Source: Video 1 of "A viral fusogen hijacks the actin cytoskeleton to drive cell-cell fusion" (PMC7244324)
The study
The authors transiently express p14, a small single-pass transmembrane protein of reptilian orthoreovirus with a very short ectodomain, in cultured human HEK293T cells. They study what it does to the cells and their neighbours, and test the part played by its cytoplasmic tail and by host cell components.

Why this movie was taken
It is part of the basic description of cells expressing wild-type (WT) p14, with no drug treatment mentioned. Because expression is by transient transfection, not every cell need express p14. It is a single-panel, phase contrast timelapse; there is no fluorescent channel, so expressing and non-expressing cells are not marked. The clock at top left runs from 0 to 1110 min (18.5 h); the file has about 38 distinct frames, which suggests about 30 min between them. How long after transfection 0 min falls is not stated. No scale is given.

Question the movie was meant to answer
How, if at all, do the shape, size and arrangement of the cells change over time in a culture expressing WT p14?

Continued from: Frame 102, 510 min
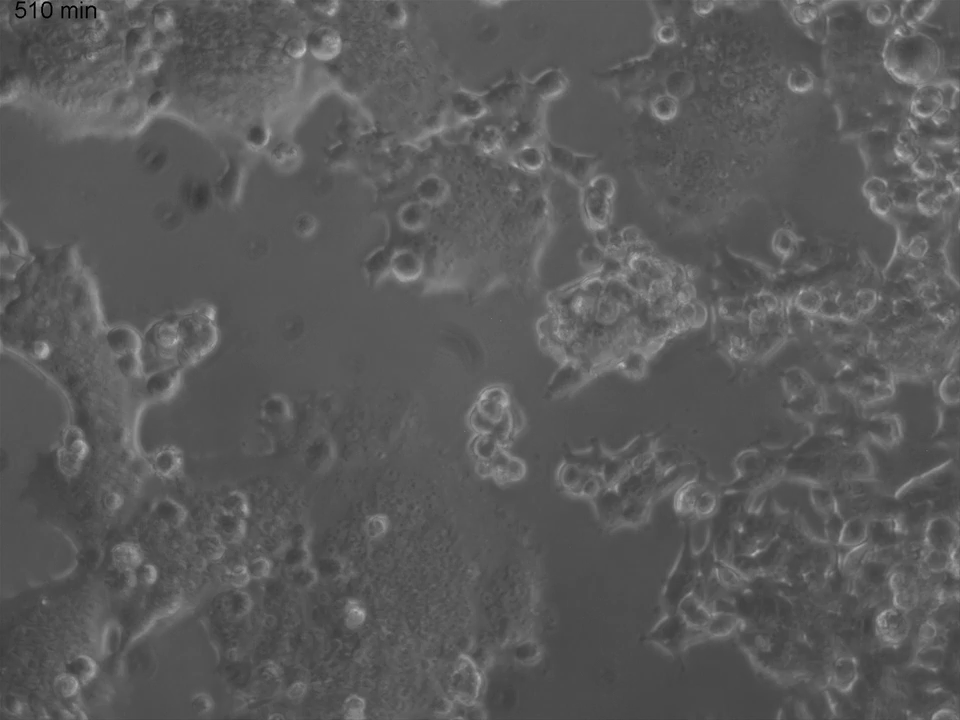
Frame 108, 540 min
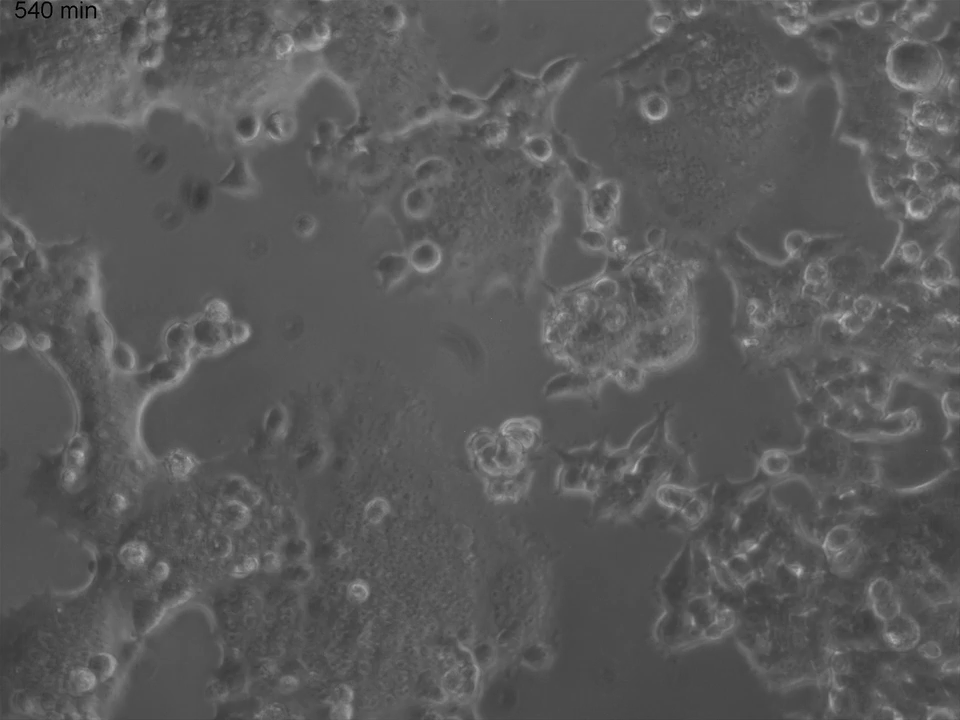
Cortical tension reasserts itself in the central cluster, so its loss of shape at 510 min was not a one-way relaxation. The knobbly mass draws its right side into a thick body with a smooth, taut edge, and its contact with the cells to the right parts, opening a clean channel. Several round profiles remain inside it, so compaction explains this as well as fusion does.

At lower right, the lumpy area left by the large sphere thins further into a dark, finely granular sheet, and several lens-shaped outlines and round cells around it are no longer visible. This continues the crumple-then-respread sequence of the large lower syncytium; the sheet may also be taking in neighbours, or simply flattening over or under them. Just above, cells draw together into a hooked ridge beside a smooth-edged gap, as expected of a tense, partly detached sheet.

Retraction also isolates a triangular cell at the tip of the upper-left sheet, while the lobed clump left by the collapsed sphere below the central cluster packs tighter, with its lobes still distinct. The large lower and upper-right syncytia stay spread, so rounding and spreading remain asynchronous.

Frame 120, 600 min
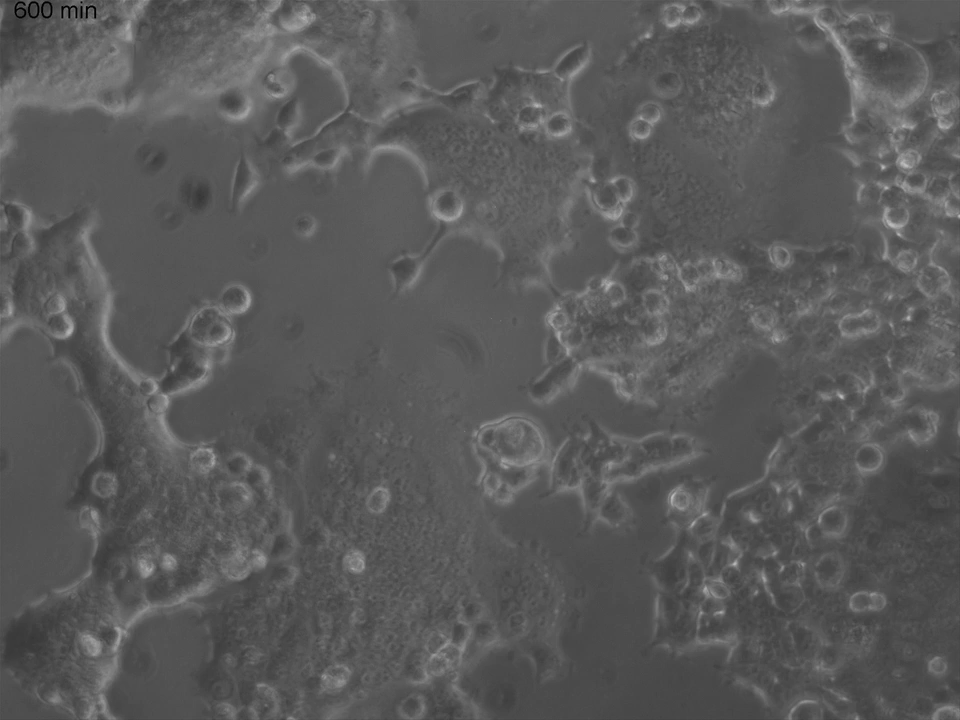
The central cluster drops its contracted shape and spreads again, like the larger syncytia before it. By 570 min its taut right edge has softened and the clean channel is closing. By 600 min that side is a thin, stippled sheet running into the cells to its right with no clear border. Renewed adhesion probably lets membranes meet again, so fusion is likely, but overlap of flattened cells could look the same. The hooked ridge and its gap give way similarly to flatter sheet.

The lobed clump becomes one smooth-edged body by 570 min, which is rounder by 600 min, with only small cells left beside it. A smooth sphere only slightly smaller occupied this spot until 390 min, so this is probably the same syncytium rounding up again, perhaps with a few added cells, rather than many single cells newly merged.

The upper-right sphere keeps its diameter until 570 min, then becomes a broad teardrop anchored along one edge, filling the area of flat cells that lay between it and the gap. Fusion with those cells would explain the larger body, although re-adhesion and spreading could contribute; lysis does not fit. At left, by contrast, a flat margin retracts, joining two gaps and leaving a narrow band.

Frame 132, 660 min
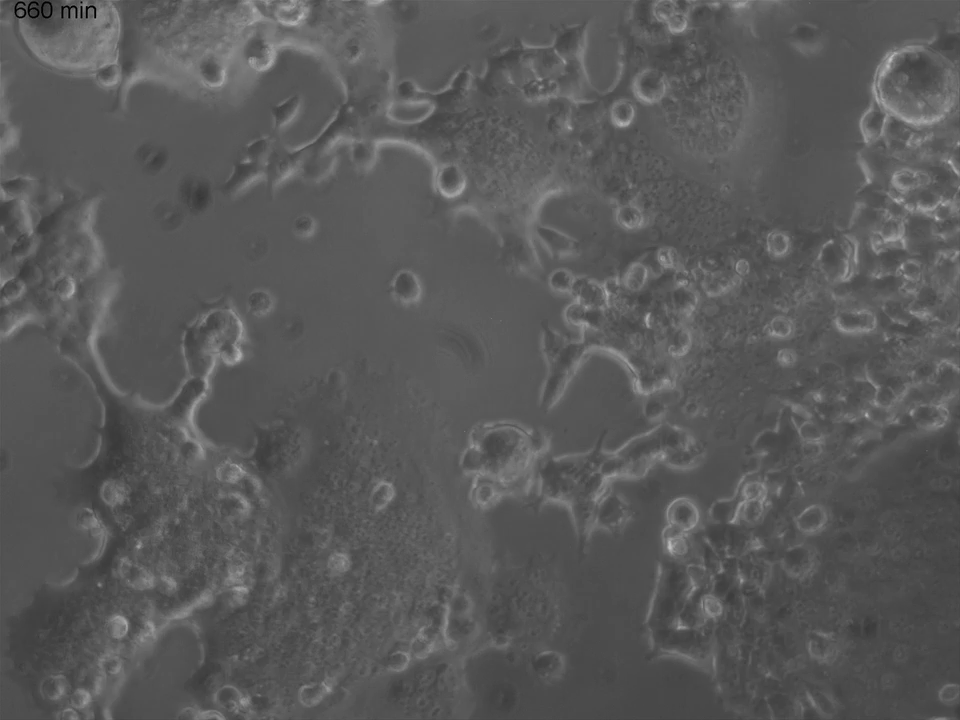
The central syncytium keeps spreading into the gap between itself and the lower-right cells, mostly by 630 min. By 660 min a continuous, finely stippled sheet runs across much of that region, and apart from a row of round cells its border with the upper-right syncytium has faded. This strengthens the case for fusion among flattened cells, although overlap remains possible. Tension persists at its lower-left rim, which pulls into a smooth concave arc.

Elsewhere the spread-to-rounded switch recurs. The teardrop at upper right retracts by 630 min and is a smooth sphere by 660 min. It is about 1.4 times as wide as the sphere of 570 min, close to three times its volume if both are spherical, which fits a gain of cytoplasm by fusion; swelling is the main alternative. At upper left, a broad granular sheet holds until 630 min, with a seam across it. Then the part to the left of the seam becomes a sphere within 30 min while the rest stays flat, so these were two abutting bodies and one again lost its adhesions abruptly.

In the upper-right syncytium, nucleus-like profiles tighten into a compact oval patch, with a smooth, profile-free band separating it from the neighbouring stippled field and a thin, clear outer margin still spread. This hints at active gathering rather than whole-body contraction, and shows that the contents of the two fields have not mixed. The isolated smooth body flattens and becomes less regular.

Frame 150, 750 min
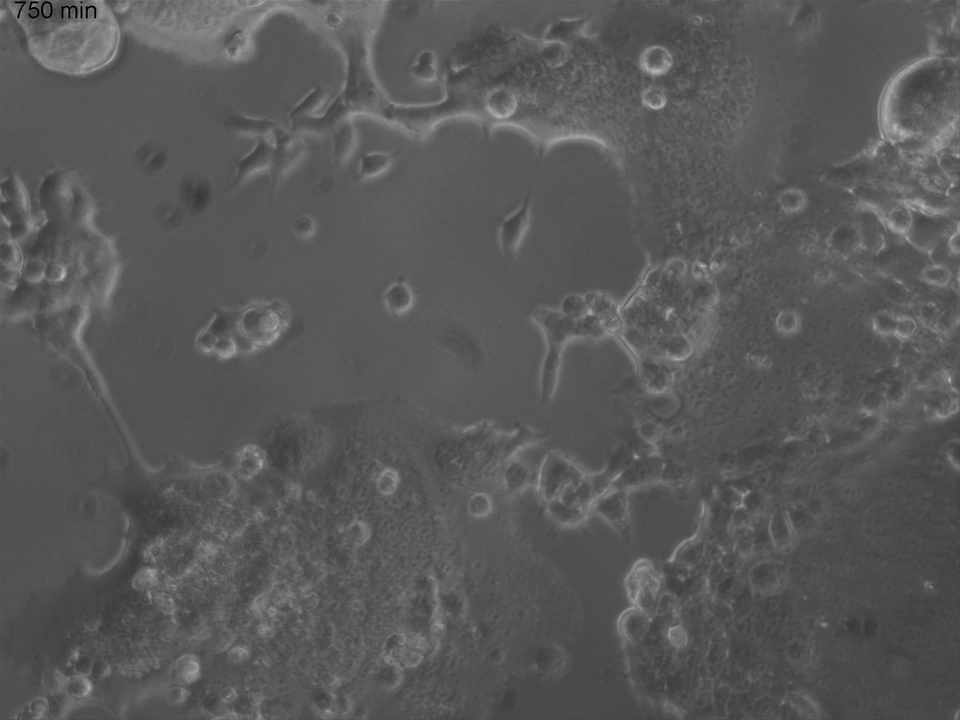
Fusion and tension now act together: flat syncytia join into larger sheets while their free edges pull back. At lower left, the thick granular sheet was still divided from the large lower syncytium at 660 min by a taut edge and a cell-free wedge. The wedge narrows to a thin band by 690 to 720 min, and by 750 min the two grade into each other, so two of the largest bodies have probably fused. In the upper-right syncytium, the smooth band that kept the oval patch of nucleus-like profiles apart fills in between 720 and 750 min, leaving one stippled sheet; the patch's outer edge stays sharp against the clear margin, so the fields have joined rather than dispersed.

Along that sheet's lower rim, the ragged margin retracts quickly between 690 and 720 min, stranding a spindle-shaped cell, then bows into arcs between pointed anchors, as expected if contractile tension works against a few remaining adhesions.

The large lower syncytium also advances toward the isolated smooth body, which flattens and seems to join its edge by 720 min; fusion is likely, though overlap is possible. Beside it, angular cells stay distinct. A lobed cell group loses its strand to the lower-left sheet between 690 and 720 min and drifts free, intact. The far-right sphere enlarges into a broader smooth-edged body, through fusion, swelling or movement into view.

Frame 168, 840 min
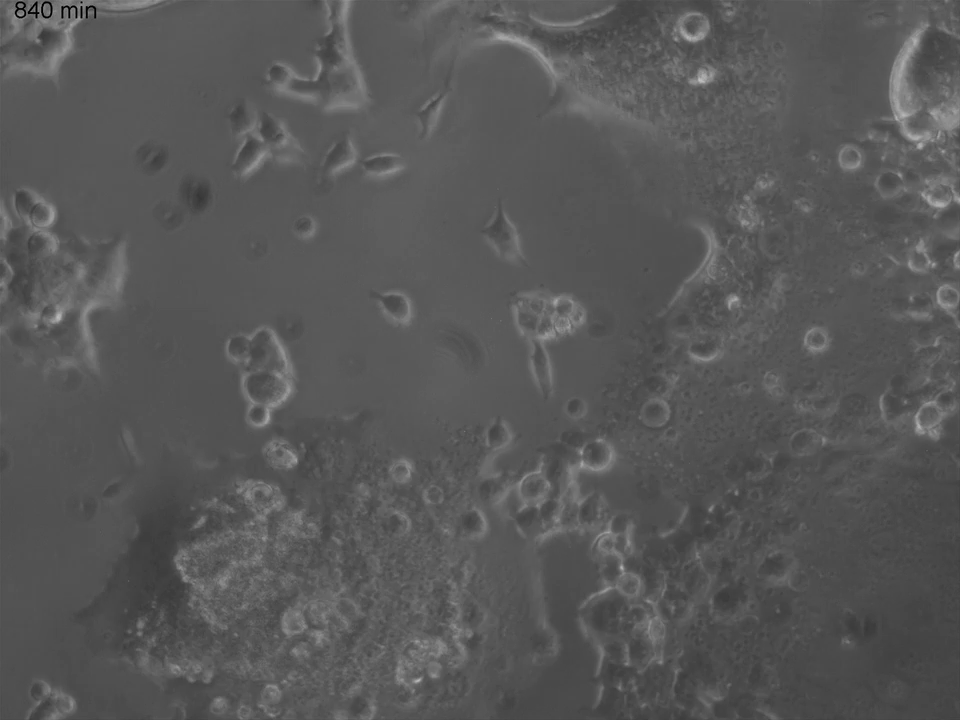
The right-hand syncytium probably absorbs a neighbour. A compact body of several round profiles, caught at its free edge, keeps a sharp outline until 780 min. Its inner border fades by 810 min, and by 840 min only granular material lies within the stippled sheet. Fusion fits this stepwise loss of a border, though collapse and flattening could mimic it. The small stalked group touching that body detaches by 780 min and stays discrete, so brief contact was not sufficient.

Tension meanwhile breaks up the upper edge. Arcs between anchors coalesce into one larger arc by 780 min, and the bridge to the upper-left tissue parts by 810 min; the rim then recoils, leaving separate spindle-shaped cells. The left-hand group's tether also snaps, leaving a remnant.

In the large lower syncytium, granular contents draw into a sharp-edged island while a thin margin stays spread. The island lies in the part contributed by the former left-hand sheet, which was already thicker and more granular, so it may be that sheet's contents contracting before they mix with the rest. Gathering by cytoskeletal motors is also possible; whole-body rounding is not what happens here.

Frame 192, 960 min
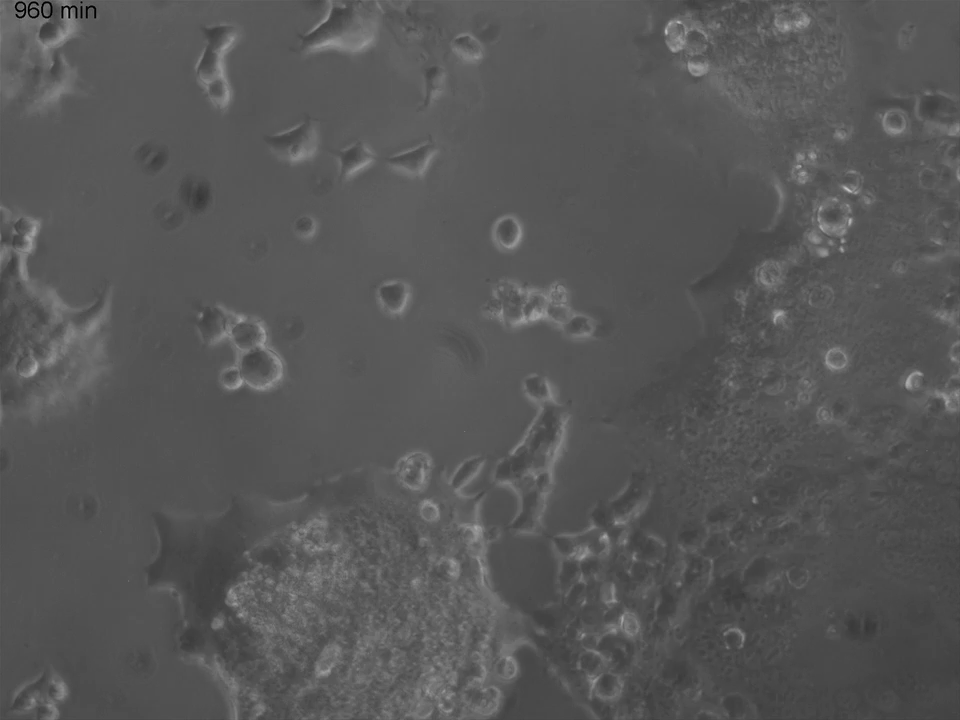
A large syncytium again loses its rounded shape abruptly, while spread margins lose ground elsewhere. The smooth, domed body at the far right gives way within 30 min to angular, lumpy profiles and then mostly to flat sheet, consistent with lost cortical tension and re-spreading; fusion or rupture remains possible. The upper rim of the right-hand syncytium recoils, leaving a blunt, densely granular lobe, while arcs along its free edge form, relax and re-form, as if adhesions and contraction alternate.

The large lower syncytium contracts as a whole. The edge of its granular island softens until most of the body is one broad, rounded, granular mass, many overlying round profiles disappear, perhaps by fusion or flattening, and its right-hand edge withdraws by about two cell widths, opening a gap toward the lower-right cells. Its thin left margin is scalloped between pointed anchors by 960 min. Nearby, a bridge of cells loses its strand to the right-hand sheet after 930 min and condenses into a cord, through merging or compaction.

A beaded, refractile ring sharpens near the right-hand syncytium's edge by 900 min, perhaps a vacuole or dying cell. Several isolated cells remain discrete, and a spread one rounds up by 960 min.

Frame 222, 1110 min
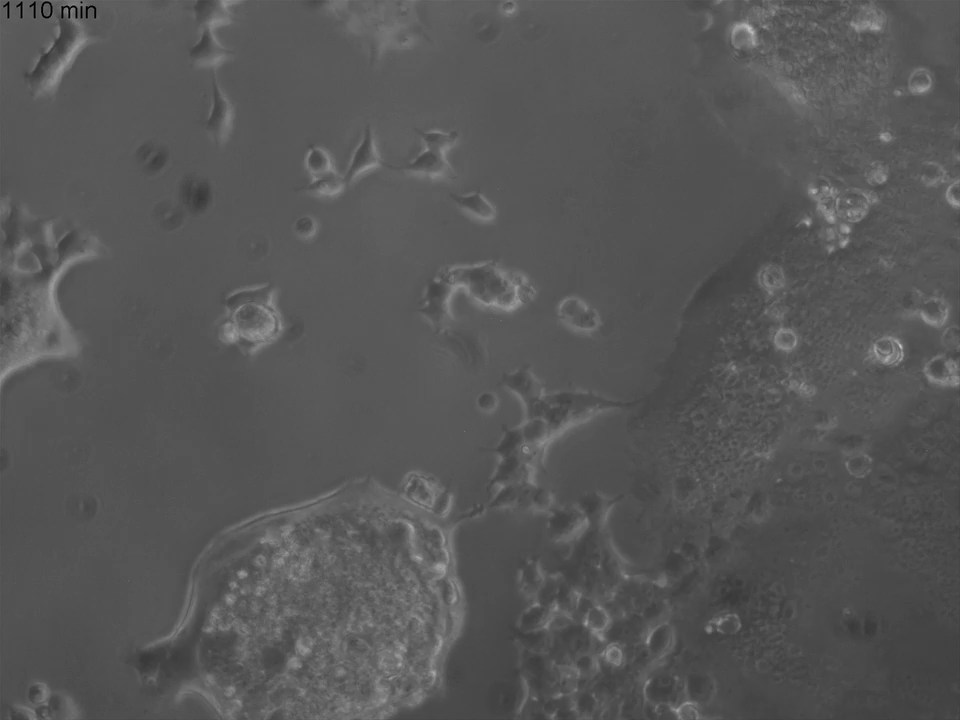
Contractile tension now almost isolates the large lower syncytium. Its broad bridge to the lower-right cells thins by 1020 min, is a stub by 1050 min and is gone by 1080 min, leaving only a fine strand to the cord of cells, which persists to the end. Its scalloped left margin then becomes one taut, refractile arc between a few remaining anchors, as expected when cortical tension outpulls intermediate adhesions. Persistent folds along the opposite side suggest slack or gathered surface, while the granular contents stay massed inside a thin rim.

The left-hand cluster, a larger rounded body with several small cells, becomes mainly one rounded body with a flattened fringe, through fusion or tight packing. The cord extends a pointed process that reaches the right-hand syncytium's edge by 1110 min, renewing contact without visible merging.

Unfused cells still cycle: the isolated cell that had rounded elongates by 1020 min and is a pair of small cells by 1050 min, most likely a division, and a second rounded cell may divide by 1110 min. The right-hand syncytium stays spread, and the beaded ring at its edge becomes a vesiculated cluster, favouring a dying cell. Many lower-right cells remain discrete. Over 18.5 h, then, the culture probably enlarges its syncytia by incomplete fusion, while they repeatedly round, respread and tear from neighbours.

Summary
P14 is known from other work to fuse its host cell to neighbours, and this culture behaves as expected: HEK293T cells probably merge into ever larger syncytia. Fusion had likely begun by 0 min, when a thin sheet already held dozens of nucleus-like profiles without visible borders among many single round cells. From 60 to 330 min, contraction dominated. Sheets withdrew, lost their bridges and rounded into smooth spheres, the largest holding roughly 40 single-cell volumes, probably as cortical actomyosin tension outpulled adhesions. From about 360 to 510 min, several of these bodies crumpled or flattened and respread as stippled sheets. Later rounding at 660 min shows that cycling continued in the culture. From 600 to 840 min came the best evidence for continued fusion: a far-right sphere of constant size re-formed with about three times the volume, and borders between neighbouring sheets faded on the right and between the two large lower bodies. Meanwhile free edges recoiled into taut arcs and left cells stranded. By 1110 min, two very large bodies dominated: a broad right-hand sheet and a nearly isolated lower syncytium with massed granular contents inside a thin rim. Some cells stayed discrete, and at least one probably divided.

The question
The movie answers this partly. The change in size and arrangement is clear: a crowded culture of mostly small round cells with some sheets (0 min) becomes a few giant, probably multinucleate bodies, scattered small cells and wide cell-free areas (1110 min). The cell-free share of the field, an approximate value because very thin sheets are hard to detect, rises from about 15% to about 25% by 660 min and about 49% at the end; a count of compact round cells, which misses crowded ones, falls from about 80 to about 25 by 450 min and about 13 at the end. Shape changes are also clear, with smooth spheres at 240 min, spread sheets at 450 and 660 min, and arc-edged bodies at 1110 min. Individual fusion events are only probable, because phase contrast does not mark membranes, nuclei or cytoplasmic mixing, and several apparent mergers reversed. Without p14-negative controls or an expression marker, the movie alone cannot attribute these changes to p14, nor exclude losses by detachment or movement out of view. In other work, 293 cells given p14 by adenovirus fused and then lifted into large spheres, while empty-vector cells did not (PMC4795661), which supports p14 as the cause.

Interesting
1. Rounded syncytia respread (the large lower one, 240 to 450 min), and one small one rounded again after collapsing (390 to 600 min). Cortical tension and adhesion may alternate, with abrupt failure of one or the other. I am fairly sure of the shape change, but not of the cause. Image myosin II and paxillin live, and inhibit myosin with blebbistatin; a dye or calcium reporter would test for rupture.

2. Granular, probably nucleus-rich contents gather inside a spread rim. In the upper-right syncytium, two fields of profiles stayed apart across a smooth band until about 720 min, then joined; in the lower one the mass persisted from 840 to 1110 min. This could be motor-driven nuclear clustering, contraction of the cell interior, or slow mixing after two bodies merge. Confidence is moderate for the gathering, low for the mechanism. Track H2B-labelled nuclei in two colours while disrupting microtubules, dynein or myosin.

3. Some cells stay discrete despite apparent contact, such as the angular lower-right group. They may lack close membrane apposition, for which these proteins rely on cellular adhesins (PMC2646142), be refractory, or simply meet too little p14. Confidence is low, because phase contrast cannot prove contact. Use tagged p14, two-colour membrane labels and a cytoplasmic-mixing assay, comparing p14 level and contact time with fusion.

